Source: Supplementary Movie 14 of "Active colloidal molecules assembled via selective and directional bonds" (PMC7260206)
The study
The authors mix micrometre-sized synthetic particles with larger spheres or living cells in water between two conductive ITO-coated glass plates about 50 µm apart, apply an AC electric field perpendicular to the plates, and film how the objects move and interact near the bottom plate. They vary particle size, shape, composition and field frequency.

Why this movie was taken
It belongs to the part in which living yeast cells (species not stated; roughly spherical, 3-5 µm across) replace the large synthetic sphere. The cells are in deionised water with patchy particles called P4, each having a gold-coated (metallic) lobe and a polymer (dielectric) lobe. The field is at 800 Hz. Imaging is label-free transmitted-light microscopy on an inverted microscope, in a single grey-scale panel; there is no fluorescent marker. A title card opens the file and says the movie is sped up 3 times; the file list gives 24 frames per second for capture and playback. No clock or scale bar is visible in the frames supplied.

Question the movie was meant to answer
How do P4 particles and yeast cells behave towards each other in this field, and if they make contact, which lobe faces the cell and how does the arrangement change over time?

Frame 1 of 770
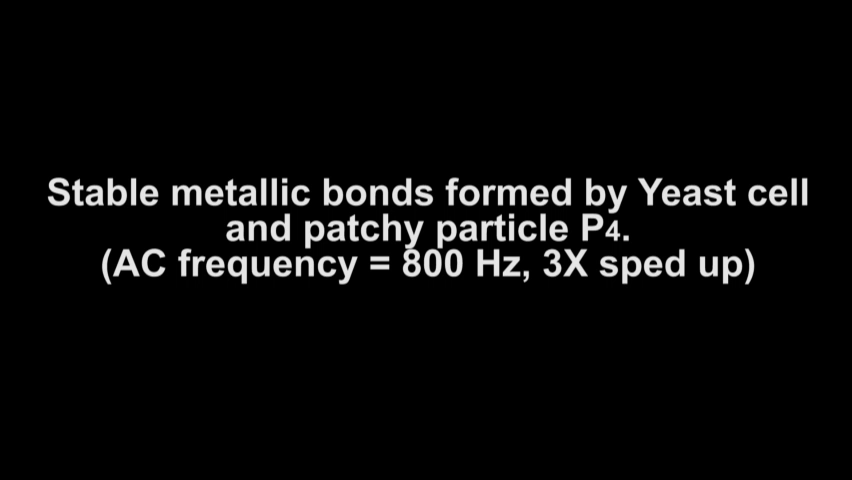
The system pairs living yeast cells, which cannot swim, with P4 particles that draw motion from an AC field. Each cell is a conductive cytoplasm inside a thin insulating plasma membrane, surrounded by a porous, usually negatively charged wall of glucan and mannoprotein. The wall also resists the turgor expected in deionised water. From other work, at 800 Hz an intact membrane still charges and largely screens the cytoplasm, so the cell should behave roughly like a soft, leaky dielectric sphere, with wall and surface ions adding to its polarisation. Ions driven along the electrode near such a body can set up flows that draw in or repel neighbours. P4's gold lobe polarises differently from its polymer lobe, so forces and flows around it are lopsided, and a cell could favour one lobe.

The experiment asks whether contact forms, which lobe faces the cell, and whether it lasts. About 32 s of playback, or roughly 1.5 min of real time at 3x, is too short for a budding cycle, so rearrangements should mainly reflect physics at the cell surface.

No cell or particle is visible yet. The title card asserts stable "metallic bonds", presumably gold-lobe contacts rather than chemical bonds; the coming frames must test that claim.

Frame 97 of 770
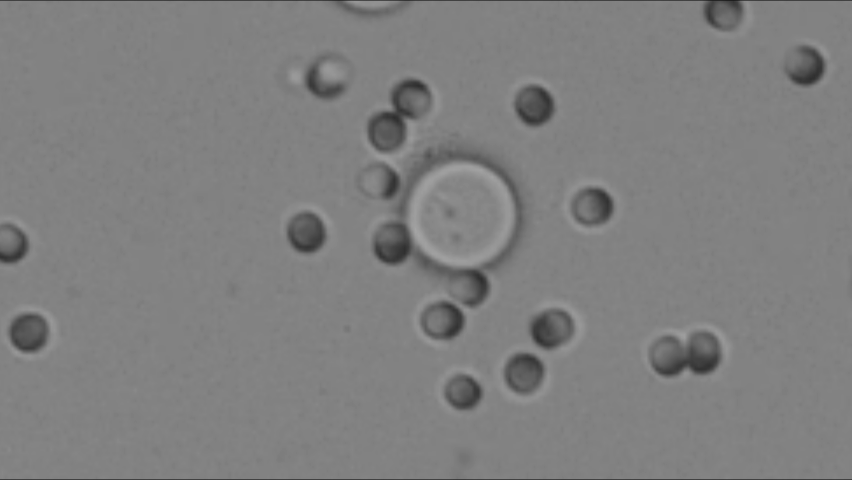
The yeast cell has P4 neighbours at its wall, but they have not adopted a common orientation, so this looks like loose encounter rather than settled binding. One round, unbudded cell, nearly three particle diameters across, sits among scattered particles, with the edge of what is probably a second cell at the margin of the field. If the darker half of each P4 is the light-blocking gold lobe, one of the three particles at or near the wall points gold toward the cell, while the other two turn it sideways or partly away. Many free particles look almost uniformly dark, either because they are seen end-on or because this focal plane hides the boundary between the lobes.

Such mixed poses would fit Brownian tumbling before the field is applied, or an early stage of attraction; one frame cannot separate these or show whether contacts are fixed. The cell's smooth, round outline suggests an intact wall holding its shape, though it does not prove viability. Gold-lobe bonding is not yet supported.

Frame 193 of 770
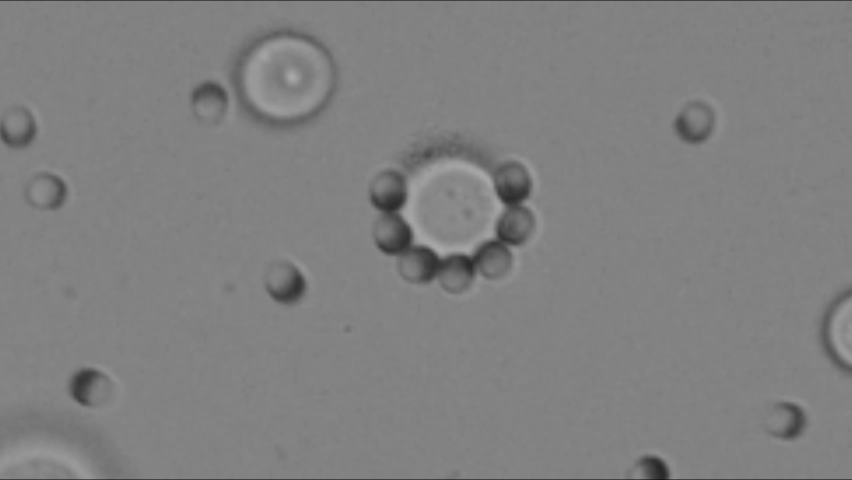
The yeast cell is now collecting P4 particles into a partial ring, and the whole system has come alive: the P4 barely move for the first 0.75 s or so, then all dart off at about seven of their own diameters per second. The field was probably switched on then, although nothing in the frame marks it, so the first loose contacts may owe nothing to the field. After the onset the wall population at first exchanges and swaps sides, with at least one particle leaving. Six then settle into a nearly steady arc for about 4 s before a seventh joins.

The contact does not lock cell and particles together. While the arc turns less than 20°, two spots inside the cell swing about 55° clockwise over 3 s, so the cell or its contents turn against a nearly fixed arc. That is more like polarisation and electrode flow than fixed glue.

If dark means gold, most gold lobes now lean toward the cell, though tilted along the chain. The half-and-half look of free P4 and the cell's narrower disc both appear in one abrupt focus change, so they show neither field-driven turning nor shrinkage. The arc's gap coincides with fine granular material that stays in one place on the glass. A second cell has moved in but has no ring, perhaps because it sits higher above the electrode.

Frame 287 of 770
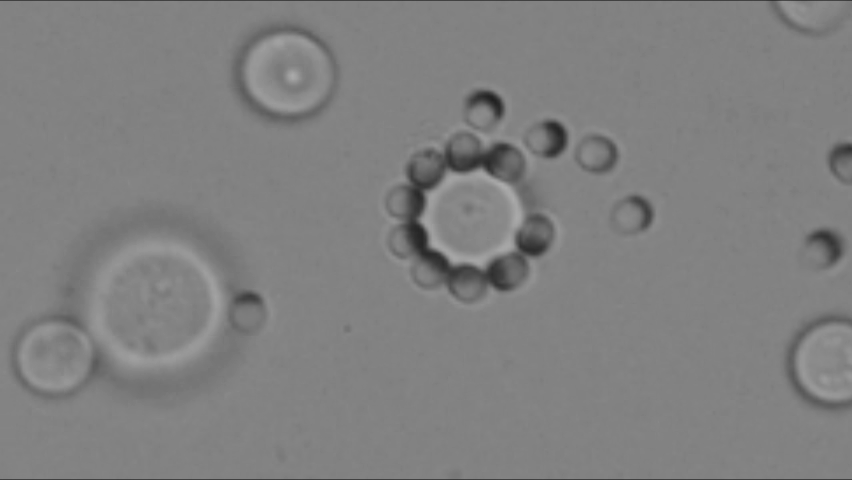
The yeast cell keeps recruiting P4 particles, and its ring grows from seven to eight to nine over about 12 s of real time. The ring stays mobile: particles spread apart and close up again, so the gaps reappear on different sides of the cell. Attraction therefore seems to hold them at the wall without fixing them to sites on it. If dark is gold, most bound lobes still point inward with a sideways tilt, so neighbouring lobes may also attract each other.

The cell or its contents now turn back: the line joining the two internal spots swings about 70° anticlockwise in the first 8 s and then only wobbles. A partial ring thus gives no steady sense of rotation. The granular patch does not block docking, because P4 repeatedly pass over that side while the patch keeps its place on the glass.

Several free particles wait beside the remaining gap, two with gold facing away, so orientation may limit capture. The stationary neighbour stays bare. A larger cell drifts in with a smaller cell or bud alongside, which swings partway around it; P4 appears beside this pair only intermittently.

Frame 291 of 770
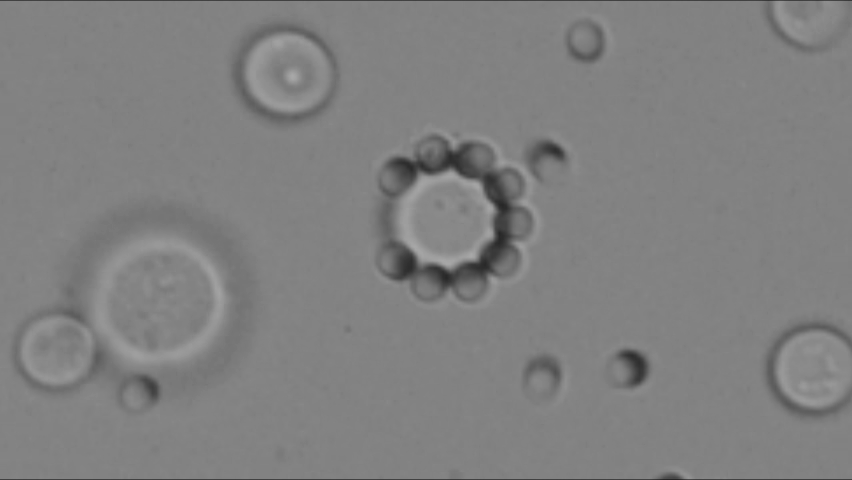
The yeast cell neither gains nor loses P4 here: its nine bound particles slide along the wall and move the vacancy to the opposite side within about half a second of real time. Particles flanking the old gap converge and close it, while those opposite part, so this is probably not rigid rotation. One P4 looks speckled, but it sits over the granular patch on the glass, so the speckle does not identify a particle. The new gap would fit about one more particle, suggesting room for ten. The ringed cell meanwhile shifts slightly toward its new gap; lopsided pushing by the particles could explain this, though background flow could too.

If dark is gold, most bound lobes still face inward and meet their neighbours' gold edges. One free P4 skirts the ring with gold outward and stays unbound, consistent with orientation limiting capture, although the gap beside it also closed.

At the larger cell, what appears to be a single P4 sweeps about a quarter of the way around the edge, so that cell can hold a particle briefly without fixing it to a site.

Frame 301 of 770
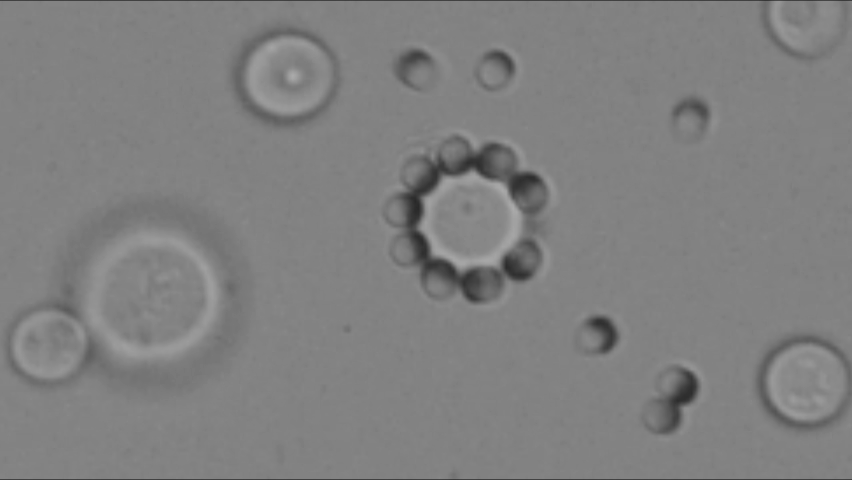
The yeast cell keeps its nine P4 particles while they rearrange: over about 1.25 s of real time, the vacancy travels around the upper flank to the opposite side, pausing partway. Particles probably slide one after another into the empty place, passing the gap along. Attraction thus fixes the particles' distance from the wall more firmly than their position around it, and most presumed gold lobes still face inward.

The cell again shifts toward the newly opened gap, by about half a particle diameter and mainly after it opens. This strengthens the idea that unbalanced pushing by the ring moves it, though drift remains possible. The granular patch on the glass shows through as the gap passes over it and is covered again when particles close up.

The larger cell has lost its visiting P4. Elsewhere, two P4 particles pair, apparently gold to gold, pass close to another cell and move off, leaving it bare; pairing may compete with docking.

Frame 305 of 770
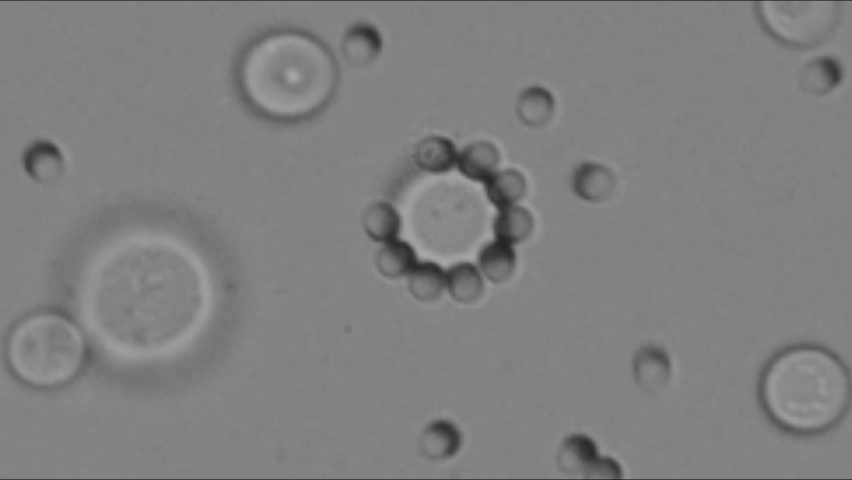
The yeast cell keeps nine P4 particles while the vacancy jumps twice around its wall in about half a second of real time. It continues in the same sense as in the last interval and has now travelled nearly a full circuit. The simplest reading is sequential sliding: particles on one side advance about one place the opposite way while the rest hardly move relative to the cell. Since individual P4 cannot be tracked between images, exchange remains possible, but the constant count argues against it. A consistent direction suggests a shared sideways tilt of the lobes drives the sliding, though chance could produce it.

The cell shifts toward each new gap in turn, which fits unbalanced pushing by the ring better than steady drift. Soft shading follows the vacancy, so it is probably the cell's uncovered, out-of-focus edge, unlike the fine grains beside it.

A neighbouring cell remains bare although a P4 passes close, apparently gold-outward, consistent with orientation limiting capture.

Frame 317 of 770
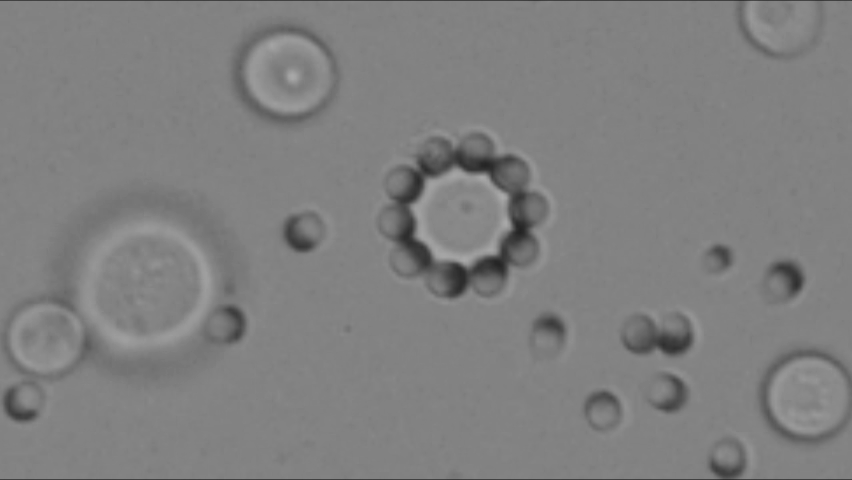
The yeast cell captures a tenth P4, and its nearly closed ring then slides around the wall together. A blurred P4 reaches the vacancy and takes its place there. Its neighbours shuffle, briefly moving the gap, then the ten spread almost evenly within about 0.75 s of real time. This supports the earlier estimate of room for ten.

Over the next 0.75 s, two darker bound particles on opposite sides of the cell both advance roughly 60° clockwise. With little vacancy left to absorb steps, the shared sideways tilt of the lobes probably drives all ten the same way. The spots inside the cell turn the same way but only by about 20°, so the ring mostly slides over the wall and drags the cell, or its contents, weakly if at all.

The cell still shifts by nearly half a particle diameter after the ring closes, so unbalanced pushing at a gap cannot be the whole explanation. A free P4, apparently gold-outward, skirts the full ring and leaves; lack of room now explains this as well as orientation does.

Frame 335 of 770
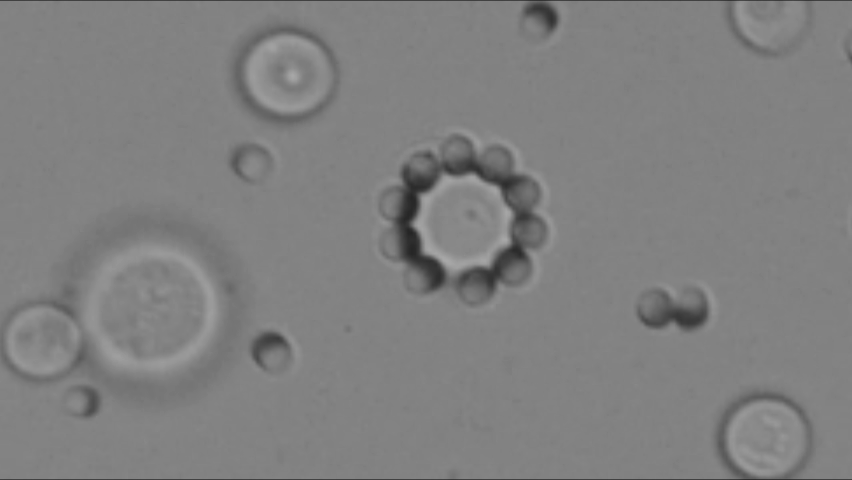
The yeast cell now holds a full-looking P4 ring: ten particles stay at the wall for about 2.25 s of real time, with none clearly gained or lost. A joined P4 pair comes within about a particle diameter of the ring, turns and leaves still joined. Pairing and lack of room could both explain why it does not dock.

The ring now carries the cell with it. For about 1.25 s in mid-interval the ring drifts about 30° clockwise as a unit, and over the whole interval the line joining the cell's two internal spots swings about 35° the same way. Sideways-tilted P4 could drag the wall through contact or shared flow, although circulating cytoplasm would move the spots too. The ring also stays fluid: its spare room, under half a particle diameter, closes and reopens in different places, so individual P4 still shuffle within the drift.

The ringed cell only jitters, with little net displacement, as expected if pushing from a nearly even ring mostly cancels. If dark is gold, bound lobes still lean inward and toward neighbours. P4 visitors at the larger cell remain transient.

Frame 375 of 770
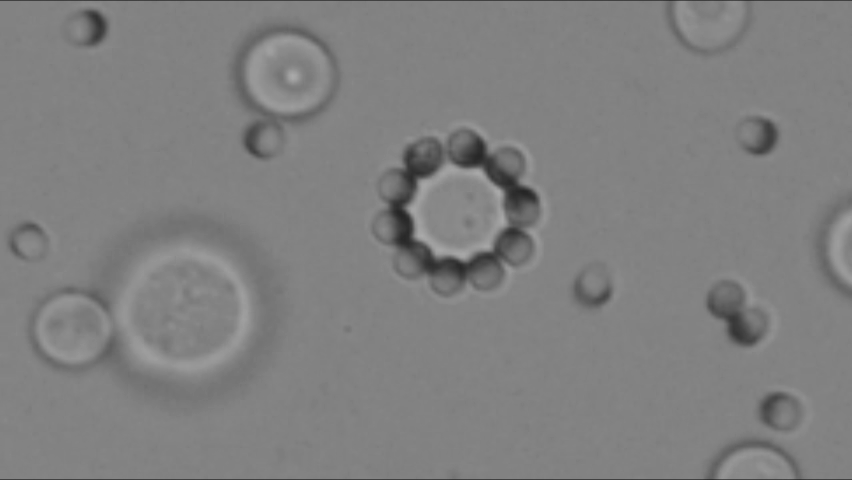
The yeast cell and its P4 ring turn slowly clockwise together. All ten particles stay at the wall for about 5 s of real time; over the steadiest 3 to 4 s the ring drifts roughly 40° with its pattern nearly unchanged, and across the interval the line joining the cell's two internal spots swings about 50°. A shared sideways tilt of the lobes probably supplies the drive. Moving together suggests that the wall is being carried round, though the spots report the cell's contents rather than the wall itself.

A free P4 comes up against the outside of the ring but is gone within about a second without starting a second layer. Access to the wall thus seems to matter more than crowding onto bound particles. The small slack closes and reopens between drifts, so the ring is not rigid. The speckling recurs at one place because that is where the ring crosses the granular patch on the glass.

The joined P4 pair turns but survives a close third particle, so its contact also lasts. The larger cell and its companion drift together, with only brief P4 visits.

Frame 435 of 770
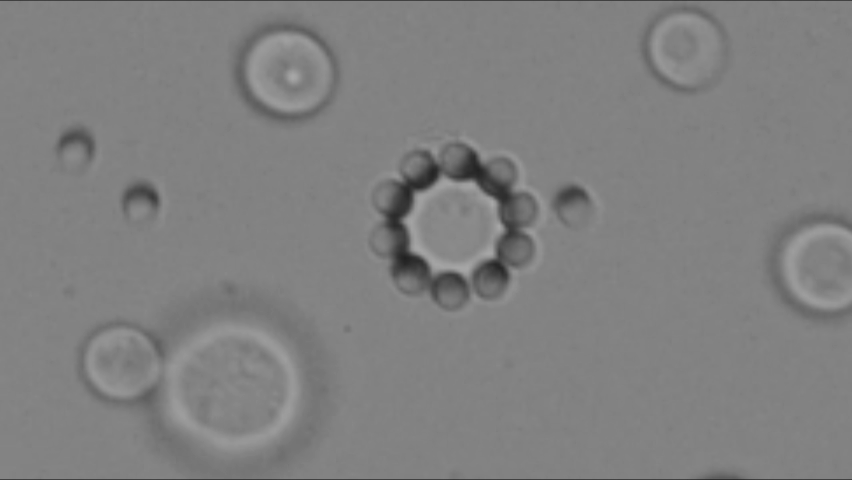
The yeast cell keeps its full ring of ten P4 while its interior turns much faster than before. Over about 7.5 s of real time, two small internal spots move clockwise from one side of the cell, underneath, to the upper side, roughly three-quarters of a turn. They keep similar spacing, so the cell or its contents are probably turning together rather than as independently jiggling granules. The speckling stays on the upper flank throughout, as expected for a patch on the electrode, so it does not argue against a turning cell. Whether the ring keeps pace is unclear, because its near-identical particles shift too far between images to follow.

The ring's slack spreads almost evenly. Three free P4 come near without forming a second layer, including one with its darker lobe partly toward the ring, so lack of wall access matters as well as orientation. The larger cell and its companion stay in contact while drifting and turning about 20°, consistent with a bud or adhesion. The joined P4 pair is no longer visible, its fate unknown.

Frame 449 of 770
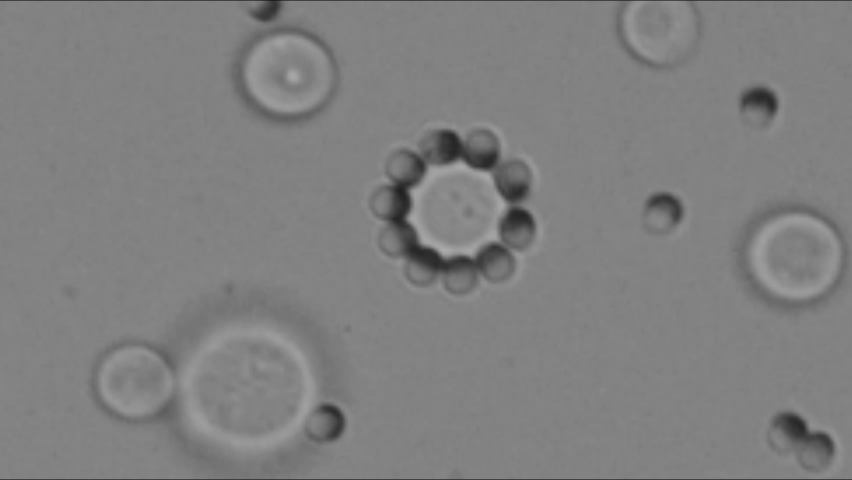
The yeast cell, or at least its contents, turns clockwise along with its ten-particle P4 ring. Over about 1.75 s of real time, two internal spots keep their spacing while the line joining them swings by roughly 40°, mostly after the first half-second. Darker bound particles on opposite sides of the cell advance clockwise by about 30° in the last 1.1 s. Sideways-tilted P4 probably drag the cell by contact or shared flow, though some slip remains likely because the particles' spacing still shifts.

Several free P4 travel with the lighter lobe leading and the darker one trailing. Gold-coated polymer ellipsoids also swim toward their polymer face in an AC field (PMC8279480), which supports reading dark as gold. A polymer-first P4 heading for a cell must then turn around to dock gold-inward. The P4 beside the ring instead leaves within about 0.25 s. One P4 touches the larger cell, too recently to judge binding, and a joined pair enters the field, perhaps the earlier one.

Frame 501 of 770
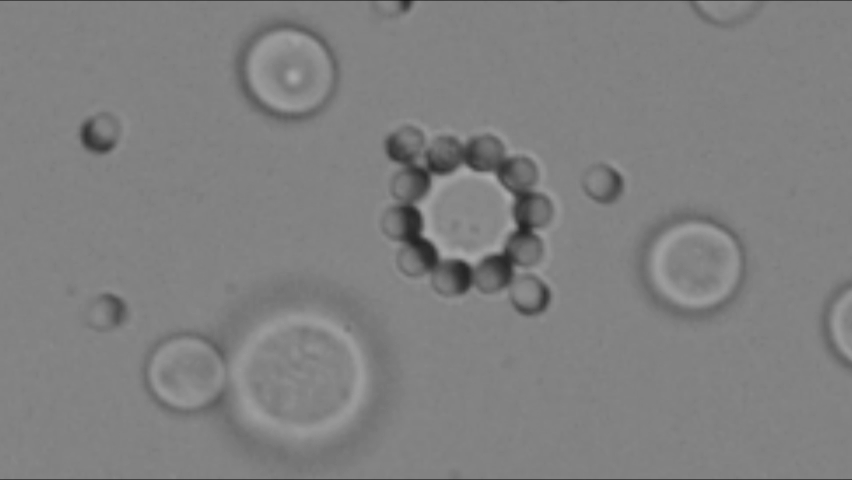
The yeast cell and its ten-particle P4 ring now turn, and pause, together. Over about 6.5 s of real time, two internal spots hold their spacing as the line joining them swings by roughly 140° clockwise. In the clearest 2 s of this, ring and spots both advance about 55°; both then almost stop for about 1.25 s before moving again. Matching speeds and a shared pause favour a cell carried round with its ring over granules moving inside a still cell, although circulating contents remain possible.

Free P4 now touch the outside of the ring. One is there and gone about 1 s later; then two appear on opposite sides. The first and at least one of the later two turn their darker lobe outward. If dark is gold, they have probably swum in polymer-first and pressed against the bound particles, without the inward-gold pose of lasting contacts. These two arrived too recently to count as a second layer.

The larger cell hosts up to two P4 but loses them, while its companion stays attached. Other bare cells drift in different directions and one barely moves, so a single background flow cannot explain their motion.

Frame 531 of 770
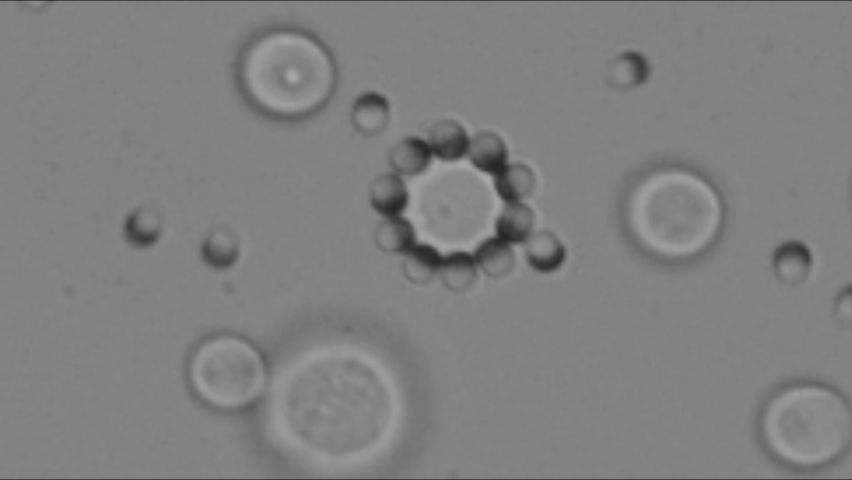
The yeast cell keeps all ten wall-bound P4, while every particle touching the outside of the ring proves transient. Both earlier outer contacts are gone within about 0.6 s of real time. Another P4 near the upper flank comes and goes, and a new one now touches the lower flank. Both turn their darker lobe outward, so if dark is gold they arrived polymer-first, a pose that again fails to hold. The ring particles, clearest on the lower arc, still turn gold toward the wall and their neighbours.

Over about 3.75 s the two internal spots turn clockwise by very roughly 60°, so the cell or its contents probably keep rotating. Yet the ring's slack briefly shifts clockwise over the top, most simply because a few P4 shuffle anticlockwise. Cell and ring therefore need not turn as one body.

Brief P4 visits to three bare cells also end. The larger cell and its companion swing nearly 20° clockwise and stay attached, whereas one bare cell stays put, perhaps stuck to the electrode.

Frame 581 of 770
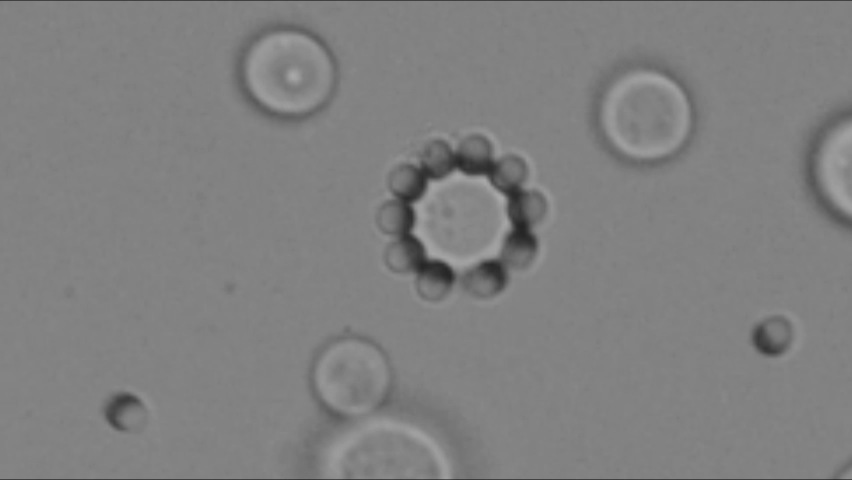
The yeast cell keeps its full ring of ten P4, but its own turning appears to stall. Over about 6.25 s of real time, the two internal spots, when visible, stay on the same side of the cell, whereas earlier they swept clockwise. The ring still rearranges: slack opens on the upper flank, closes, reopens there and closes again before a gap appears underneath. Ring shuffling therefore need not turn the cell.

The outer contact is gone within about 1 s. Another P4 lingers below the ring, darker lobe outward, and also leaves; brief visits to bare cells end too. Free P4 thin out locally, yet none of the ring is lost, so bound particles need no steady supply of newcomers.

The larger cell and its companion swing about 50° clockwise, roughly half of it within 1.1 s, with no P4 visibly attached. This weakens my claim that sideways-tilted P4 drag the ringed cell, because uneven flow around unequal bodies might also turn cells. The pair stays in contact, consistent with a bud or adhesion.

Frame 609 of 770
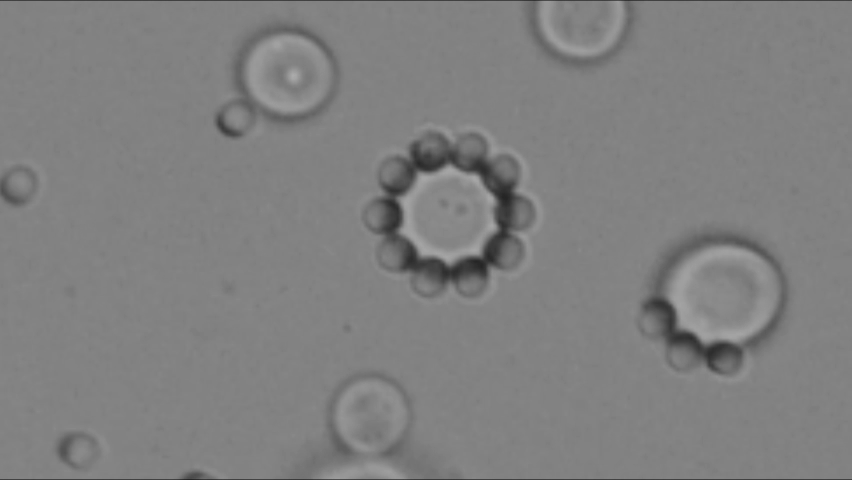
A second yeast cell now starts an arc of its own, the clearest sign that docking is not peculiar to the ringed cell. A larger, slightly oval cell enters with P4 at its wall, loses two from its upper side, then ends with three touching in a row on its lower flank. Their darker lobes face the wall, supporting gold-inward contact.

This cell already drifts toward that flank as it enters, and it speeds up from about one and a half to two and a half particle diameters per second of real time once its P4 sit only there, while a bare cell drifts a different way. Polymer-first swimming would make gold-inward P4 tow a cell. The ringed cell instead sat toward the gaps in its incomplete ring, so one rule does not explain both, and flow remains possible.

The ringed cell keeps ten evenly spread P4 and turns again: its internal spots swing about 110° clockwise from one flank toward the top in 3.5 s. Another P4 touches a bare cell with its darker lobe outward, the pose that has not lasted before.

